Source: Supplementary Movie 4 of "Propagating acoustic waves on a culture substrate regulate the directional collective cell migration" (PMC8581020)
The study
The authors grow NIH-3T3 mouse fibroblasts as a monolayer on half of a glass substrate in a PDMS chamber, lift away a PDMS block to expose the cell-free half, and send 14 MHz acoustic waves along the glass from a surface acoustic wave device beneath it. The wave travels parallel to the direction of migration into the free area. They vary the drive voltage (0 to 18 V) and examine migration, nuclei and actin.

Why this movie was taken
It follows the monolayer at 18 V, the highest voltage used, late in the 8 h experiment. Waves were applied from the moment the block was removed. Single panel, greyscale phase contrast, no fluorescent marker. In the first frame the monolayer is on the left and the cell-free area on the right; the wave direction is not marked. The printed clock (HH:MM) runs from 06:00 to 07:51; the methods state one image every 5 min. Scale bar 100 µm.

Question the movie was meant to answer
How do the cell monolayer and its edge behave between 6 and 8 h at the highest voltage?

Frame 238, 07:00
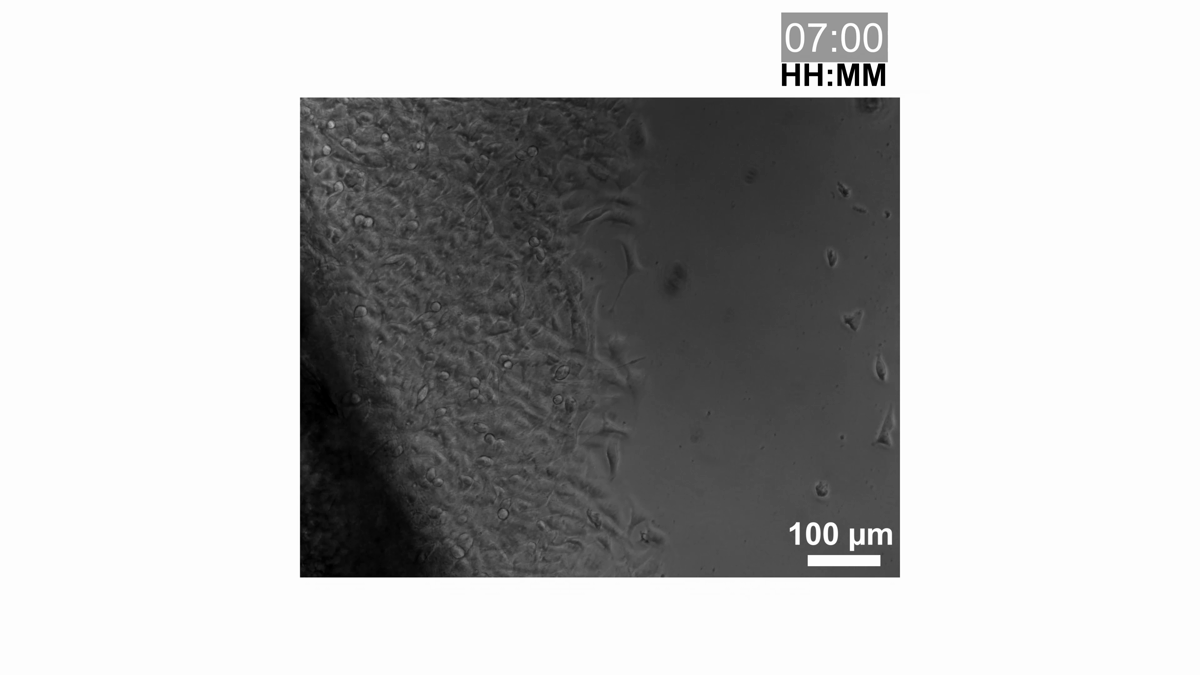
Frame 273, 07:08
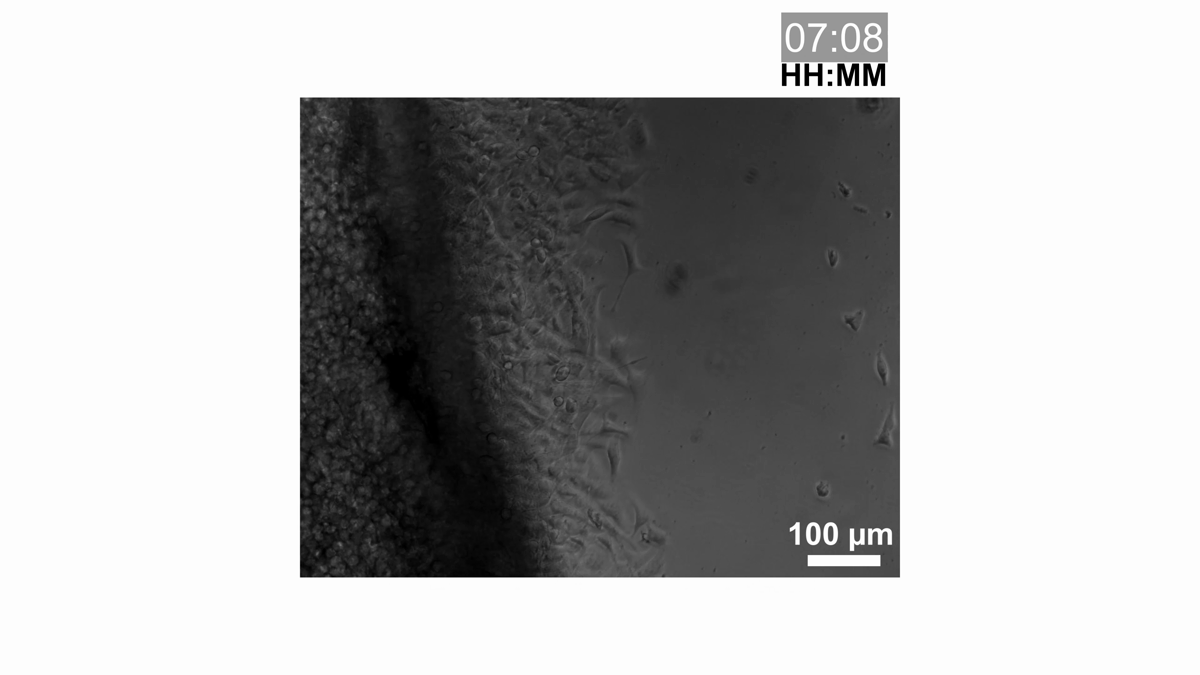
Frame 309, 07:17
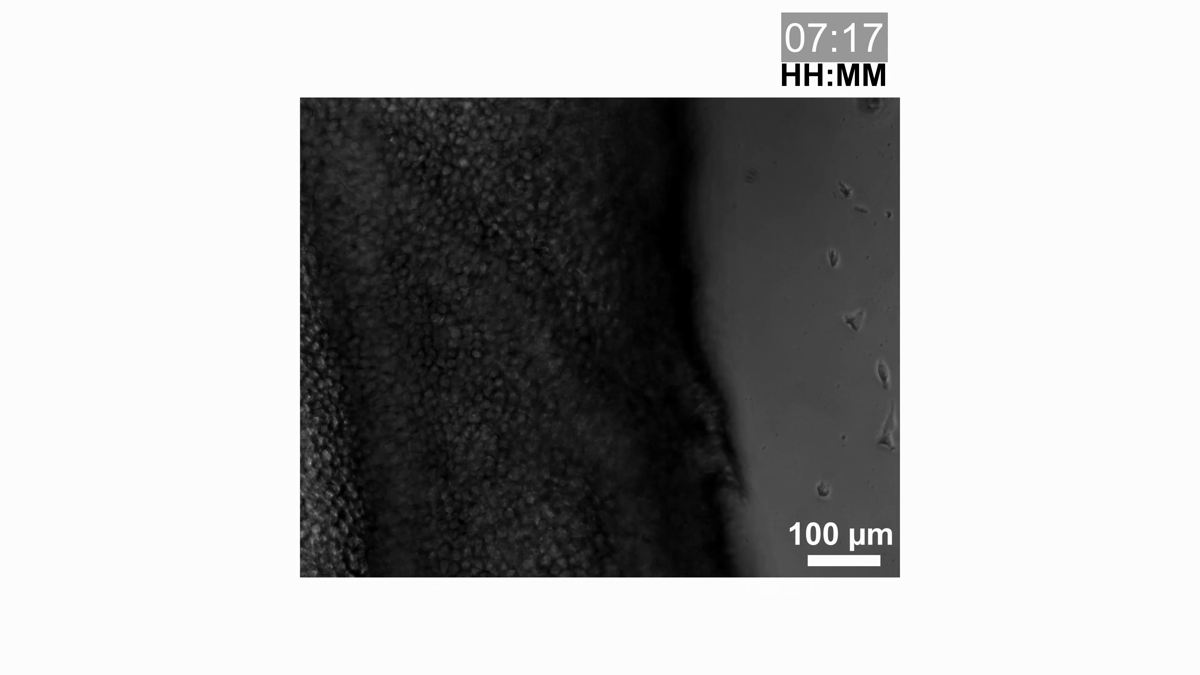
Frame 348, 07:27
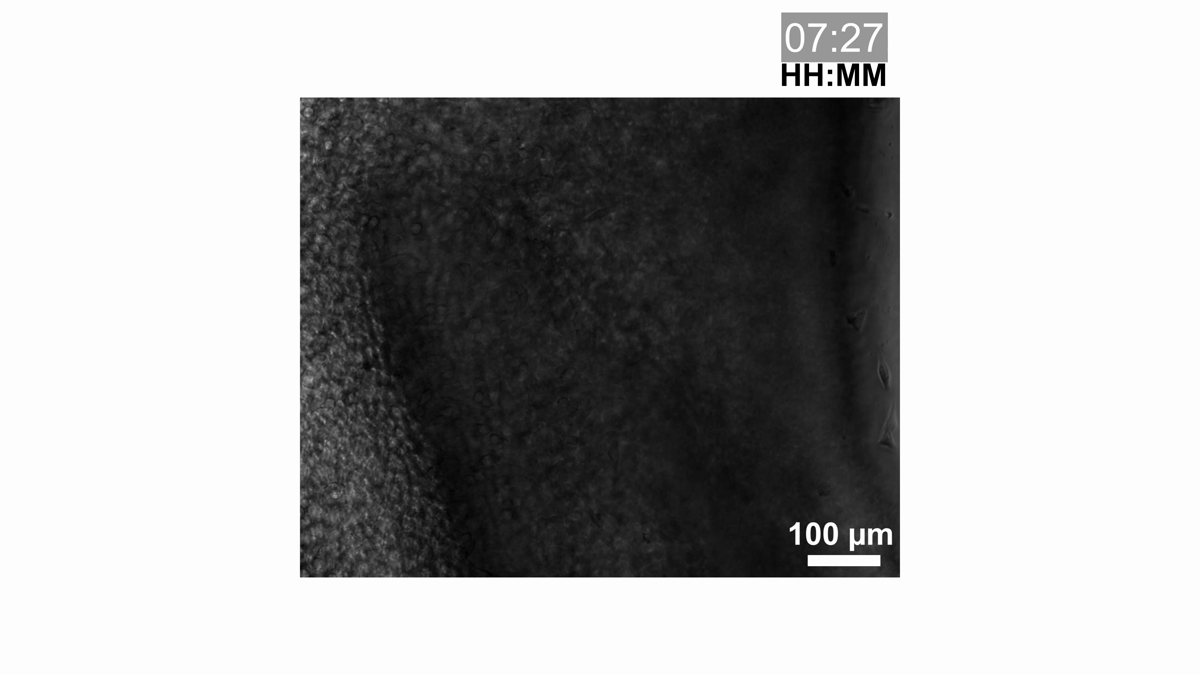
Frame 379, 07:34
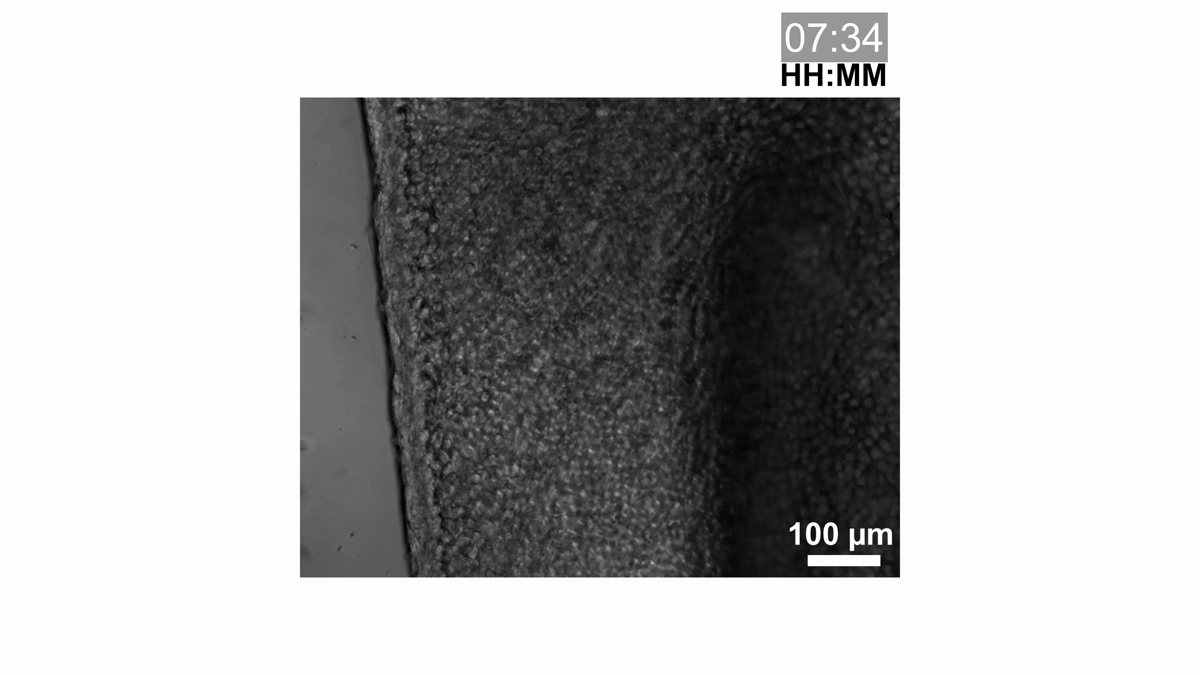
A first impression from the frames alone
Fibroblast sheet travels past its own leading edge, apparently folding over onto itself. Seen: the border of the lifted tissue crosses the old front by 07:17 and most of the remaining gap by 07:27, hundreds of micrometres per image, while fringe cells and isolated cells can be made out through it in place. Known: 3T3 crawling is tens of micrometres per hour, and recoil alone pulls tissue toward its anchored part, not beyond it. Inference: the sheet hinges or is carried by flow, giving a transient double layer in which the upper layer would be upside down, with its former basal, matrix-bearing face up. A gap that looks covered in an endpoint image would then be counted as closed although no cell migrated.

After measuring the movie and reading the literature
Peeled cell sheet slides over its own front
In one recording under the strongest sound waves, a fibroblast sheet that had come off the glass was carried over cells that were still attached, past their front and across the empty glass, leaving some attached cells beneath a second layer for about half an hour.

What cannot be shown comes first. Nothing in this movie marks which face of the moving tissue is up, a z-stack does not exist, and the one movement test of folding went against a simple hinge. This is also a single event: the only other 18 V field shows no lifted sheet.

What is seen is firm. Lifted fibroblast tissue enters from the wall side and its dark border advances about 180, 305 and 240 µm between successive images from 07:00 to 07:27, ending about 330 µm beyond the old front. Crawling in the paper is about 14-18 µm per hour at 0-10 V. Attached cells remain underneath. Their texture from 07:00 is recovered through the sheet in 14 of 18 tiles at 07:17 and 17 of 18 at 07:27, against 1 of 18 for mirrored controls, and individual cells can be recognised by eye at 07:27. The fringe shares the small drift of isolated cells on the glass, so the covered front had not measurably moved. Pooled signal continues to 07:51 (z 10.6, 8.5, 6.6), although only 9 of 18 tiles register at 07:34, and an earlier reference gives a weaker result.

How the sheet got there is open. A fold is suggested by a smooth rear edge with bare glass behind it, and by attached tissue that ends just inside that edge and is shifted more the nearer it lies, a gradient that only partly repeats with the earlier reference. A peeling hinge should make the sheet move twice as fast as the edge; it moves 1.2-1.4 times as fast in both measurable intervals, closer to a sheet sliding as one piece. I give fold and sliding sheet about 45% each. Brightness cannot count layers.

The paper reports the delamination, near the wall, and measures streaming of about 56 µm/s at the monolayer, described as a counterflow. Carriage by flow higher in the medium, lift or contraction is inference. I found no mention of overlap, but Supplementary Fig. 5, with its delamination schematic, could not be opened.

The nearest opened work describes NIH-3T3 sheets that peel from their edges and fold or roll with liquid movement; another describes self-folding 3T3 sheets. What remains new is the setting: a sheet overrunning its own front while front cells stay put. For this field, the visible tissue border does not measure migration. The first reader's warning of false gap closure is not borne out by the published 18 V values, which are negative.

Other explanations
1. Detached sheet sliding right side up (about 45%). For: edge and sheet move nearly together (ratio 1.2-1.4). Against: the shifted margin of the attached layer suggests coupling, not decisively.
2. Rolled or buckled sheet with a rounded leading border (about 10% alone; can coexist). For: thick dark border. Brightness cannot decide: the flap is about 25-30 grey levels over bare glass and over cells alike.
3. The whole monolayer lifted, nothing left beneath (under 3% at 07:17-07:27). Against: registered tiles 14 and 17 of 18.
4. Stage jump, splice or focus artefact (under 3%). Against: isolated cells, fringe and bare glass stay within 1-4 px of their original places.
5. Video-codec carry-over or fixed camera pattern (under 3% at 07:27, about 5% later). Against: the offset advances 2, 3, 3, 4 px with drift instead of staying at 0, and z does not decay within a held image. Successive covered images do match at zero offset (z 9), as static attached cells would, so that comparison alone does not exclude carry-over; the moved offsets from 07:00 and the cells seen by eye do.

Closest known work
Nearest: PMC13274700 (passages opened). NIH-3T3 sheets detach from the edges, contract, corners fold through liquid movement, about 10% roll or fold. Same: cell line, peeling, folding by fluid. Left as new here: the sheet crosses its own migrating front under acoustic drive, while attached front cells stay registered beneath it.
PMC7174313 (passages opened): NIH-3T3 sheet peels from a degrading gel, sometimes from one side, and self-folds. Differs: trigger, no attached layer overrun.
PMC7289836 (passages opened): ultrasonic vibration detaches cell sheets; harvested sheet without folded parts. Differs: no overriding described in those passages.
PMC9583098 (not opened, search abstract only): Lamb-wave streaming detaches cells.

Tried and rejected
Layer counting by brightness: rejected, equally dark over glass and cells. Coarse correlation: weak; the finer filter was chosen after that, then checked with mirrored nulls and small tiles. 06:43 reference: confirms 07:27 mostly, late images only partly. Hinge speed test: ratio about 1.2-1.4, not 2, against a simple peeling fold. Codec carry-over: no decay within held images, offset follows drift. False gap closure in the paper's data: its 18 V speed is negative, so not borne out. Whether recoil could carry tissue past its anchor was not tested.

